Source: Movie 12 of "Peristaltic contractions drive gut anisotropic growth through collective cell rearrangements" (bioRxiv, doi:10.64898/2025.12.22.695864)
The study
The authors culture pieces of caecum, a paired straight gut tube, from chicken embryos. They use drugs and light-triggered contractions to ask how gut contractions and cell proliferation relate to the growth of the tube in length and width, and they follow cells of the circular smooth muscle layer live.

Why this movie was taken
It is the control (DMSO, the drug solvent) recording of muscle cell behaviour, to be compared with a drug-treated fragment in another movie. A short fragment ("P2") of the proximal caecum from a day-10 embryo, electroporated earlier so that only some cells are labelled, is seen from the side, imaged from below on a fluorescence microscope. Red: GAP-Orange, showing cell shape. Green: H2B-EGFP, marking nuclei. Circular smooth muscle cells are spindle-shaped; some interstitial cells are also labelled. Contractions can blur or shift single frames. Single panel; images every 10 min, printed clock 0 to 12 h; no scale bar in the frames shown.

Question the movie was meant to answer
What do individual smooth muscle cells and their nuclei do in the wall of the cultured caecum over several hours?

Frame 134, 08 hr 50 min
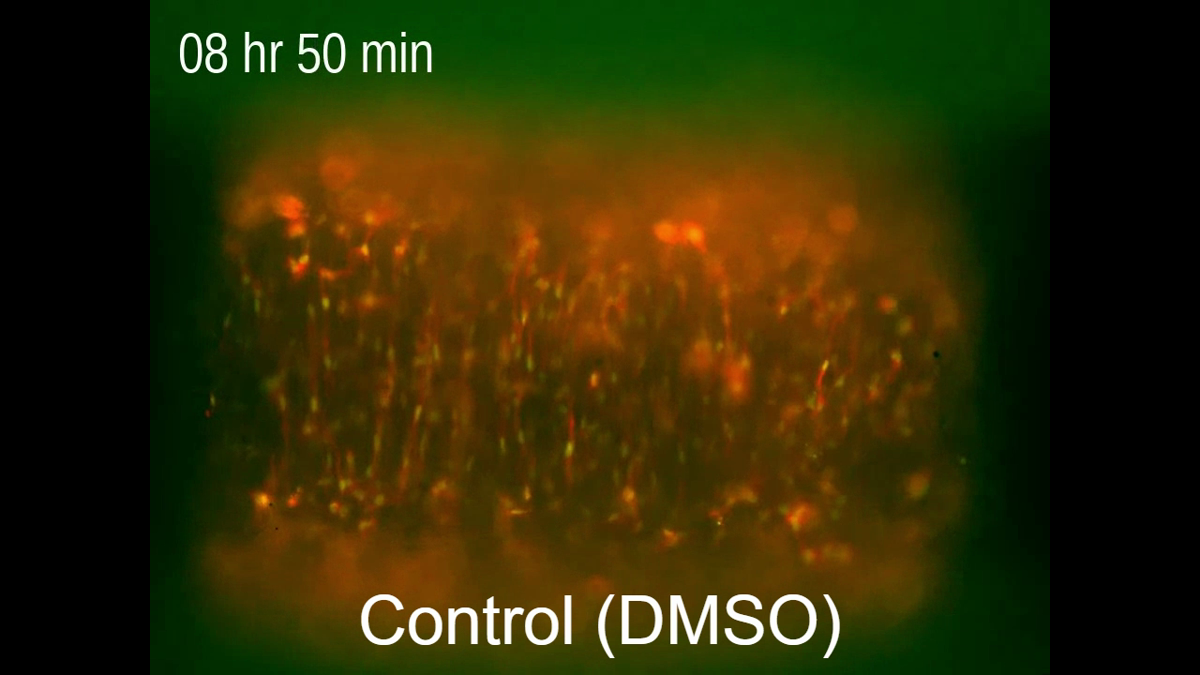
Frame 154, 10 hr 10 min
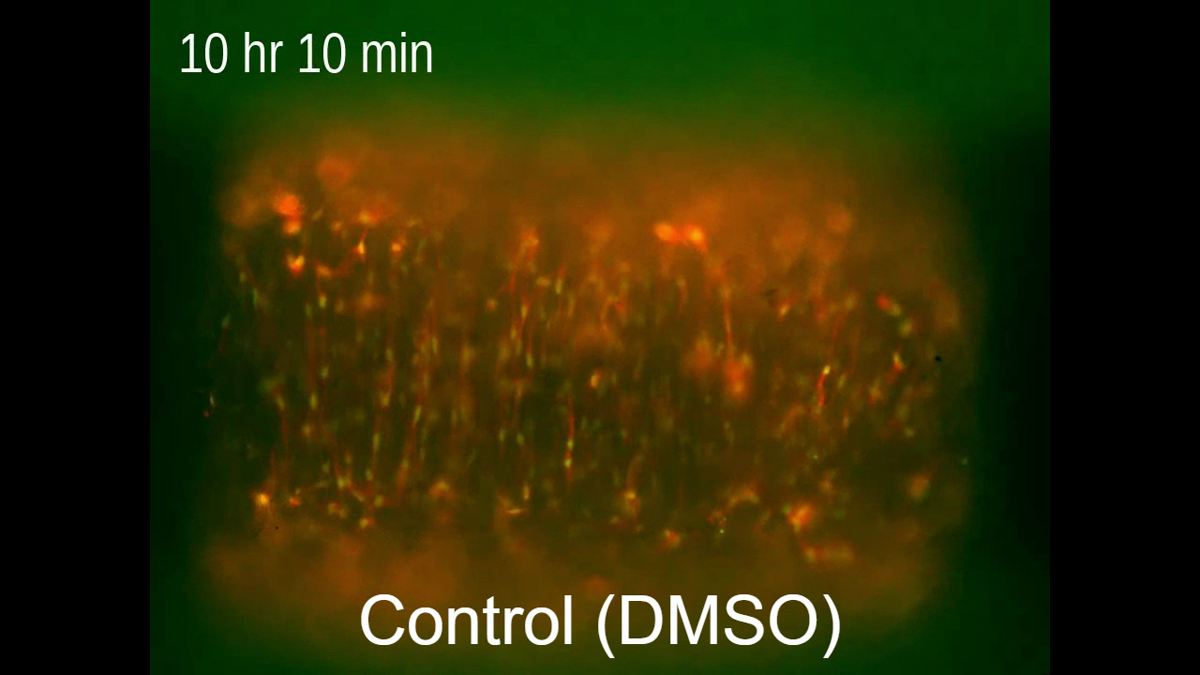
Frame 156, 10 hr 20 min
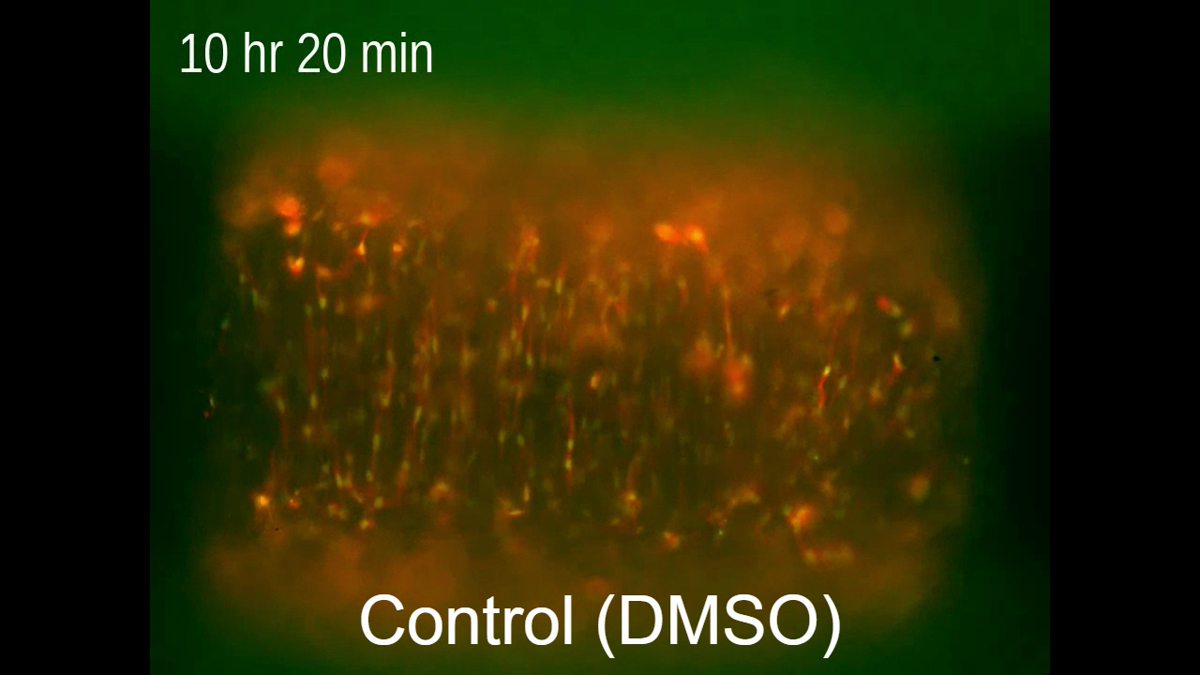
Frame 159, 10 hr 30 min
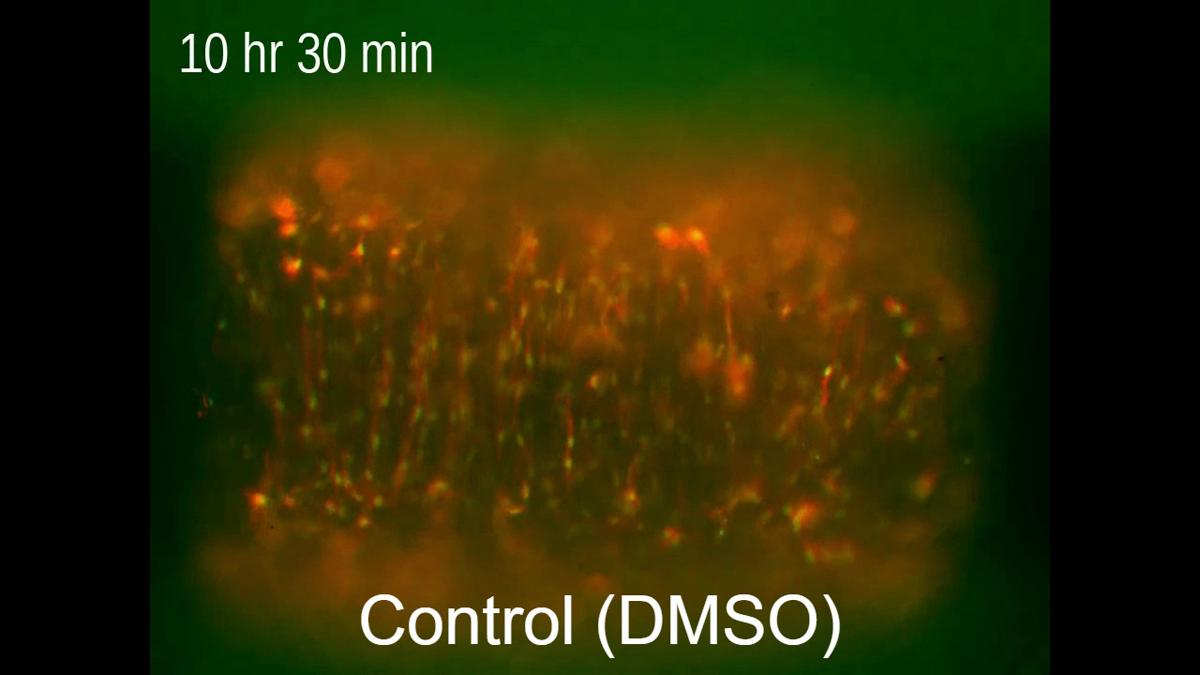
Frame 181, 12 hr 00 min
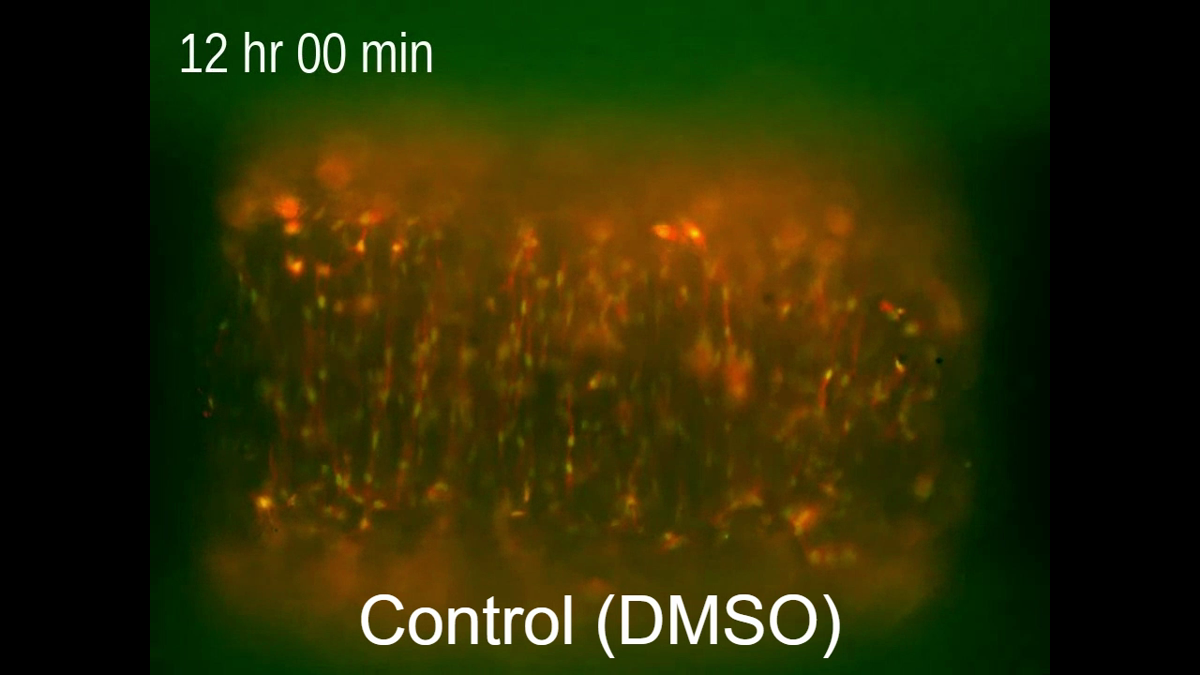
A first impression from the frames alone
A muscle cell divides inside its own long process, and its daughters keep drifting apart along that track for over two hours. Seen: the H2B-EGFP nucleus becomes a compact bar across the cell at 09:30 and is two spots in line by 09:50. GAP-Orange still marks the long process. The daughters' spacing keeps growing to 12:00, well after the fast separation, with no clear shift along the tube axis. Established: many cultured cells round up at mitosis but often keep retraction fibres, and some elongated cells divide while keeping their shape. Inference: the retained process could guide the spindle and act as a rail that keeps both daughters circumferential, so each division first adds girth. The slow phase would be a second, post-mitotic step of active sliding or regrowth, separate from anaphase.

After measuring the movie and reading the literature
Gut muscle cell divides without rounding up
One spindle-shaped gut muscle cell divides along its length while its long arms stay visible, an event the authors already show for this same cell, and its two nuclei then part slowly at a speed ordinary for these cells.

The main limits come first. Only one control division could be followed; two searches of the movie found no second. Its slow late separation did not repeat in any of three nifedipine divisions. Whether the arms guide the spindle cannot be tested here.

The event is real. One circular smooth muscle cell near the middle of the control caecum shortens its nucleus, forms a bright bar across the cell at 09:30 and has two spots in line by 09:50. Membrane label above and below the nucleus persists through plate and anaphase, with the upper arm dimming about 15-20%. At the plate, both arms are brighter than all of about 60 neighbouring columns. One looser control column had matched the lower arm. No clear swelling of the body is seen, near the limit of resolution. The nuclei then go from about 14 to 21 um apart by 12:00, with about 2 um of offset along the tube (scale).

The late drift needs no special mechanism. It runs at 2.7 um/h, and the paper's median circumferential speed of single cells is 2.22 um/h. Eight of 78 unrelated same-column pairs part as fast, 10 of 78 without the last image, and 5 of 17 among the brightest nuclei. The sisters are thus on the fast side of ordinary, not outside it. Local stretching gives only 0.5-1.5 of 9.6 px. Recentring of nuclei in two shorter daughters is another plain source, but the late movement is mostly the lower daughter's, and cell tips are not resolved, so I cannot choose between recentring and crawling.

In nifedipine, Movie 15's cell appears by eye to keep red on both sides. By measurement the upper arm stands out in one of three cells and the lower arm in none. I therefore claim retained arms for the control cell only.

The paper already holds the core event. Movie 14 and Fig. 4d are this very cell (match 0.96). Fig. 4e gives the division axis and the text the consequence for girth. Fig. 5a shows most sister pairs farther apart along the tube at 6 h, which speaks against a lasting rail. Fig. 3 adds fixed-cell sizes only. Circumferential sister spacing is not plotted in the figures viewed.

The nearest known work opened is isomorphic division in endothelial and mesenchymal-like cells (PMC7619237), followed by elongated division in 3D gels (PMC4872764). What is left is one possible further example in gut muscle. Confocal stacks of many divisions, with matched unrelated neighbours, would settle it.

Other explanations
1. Process as a rail with a distinct active sliding step (first reader). For: fixed axis, slower second phase, sisters in the upper 10-30% of pairs. Against: rate ordinary; 0 of 3 nifedipine pairs show a steady slow phase; Fig. 5a shows sisters of most tracked pairs farther apart along the tube at 6 h than at 30 min, so a rail would not hold them long. Untested: whether the arm guides anything. About 8%.

2. Tissue stretch around the girth. For: local strain positive. Against: 0.5-1.5 of 9.6 px. About 5% as main cause.

3. The red process belongs to another labelled cell over the dividing one. For: widefield, single plane, one neighbouring column in a check as bright as the lower arm. Against: arms in line with the nucleus on both sides before, during and after, brighter than all columns in the wider control. About 7%.

4. Drift, focus or repeated frames. Rejected for the division (ordered plate-to-anaphase sequence; same in Movie 14). Without the last image the late rate falls only to 2.36 um/h.

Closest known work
Nearest, PMC7619237 (opened, passages): "isomorphic" division; elongated endothelial tip cells and other mesenchymal-like cells keep interphase shape and unretracted processes through mitosis in vivo. Same: shape and processes kept. Differs: cell type, and focus on unequal daughters. Left as new: at most, one embryonic gut muscle cell as another example.

PMC4872764 (opened, passages): cancer cells in 3D collagen mostly stay elongated and the long axis predicts the division axis; cites 3T3 cells in fibrin keeping long protrusions that correlate with division direction. Differs: cell lines in gels; most of its own cells withdraw protrusions.

PMC7423972 (opening only): review of mitotic rounding. PMC8664829 and PMC8222382 (openings only): gut muscle and elongation, enteric neural crest; nothing on muscle mitosis in what was seen.

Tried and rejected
Two automatic searches of Movie 12 found the known division (ranks 4 and 1) and no other clear trackable one; two candidates (256,289 and 346,488) looked like nuclei moving into view or overlapping. A search of Movie 13 gave three divisions. A peak-based spacing in Movie 14 suggested shrinkage at 80 min; centroids gave 95.7, 94.4, 105.1, 109.6 px, in line with Movie 12. The retained-arm measure was repeated with a wider control and on the nifedipine divisions: it held for the control cell and did not hold for both arms in any nifedipine cell. The non-sister comparison was repeated at three brightness limits and without the last image. My first report's wording that the nifedipine cell clearly keeps processes on both sides is narrowed: by eye only. The Movie 13 part of a check gave no output and was rerun as a check.

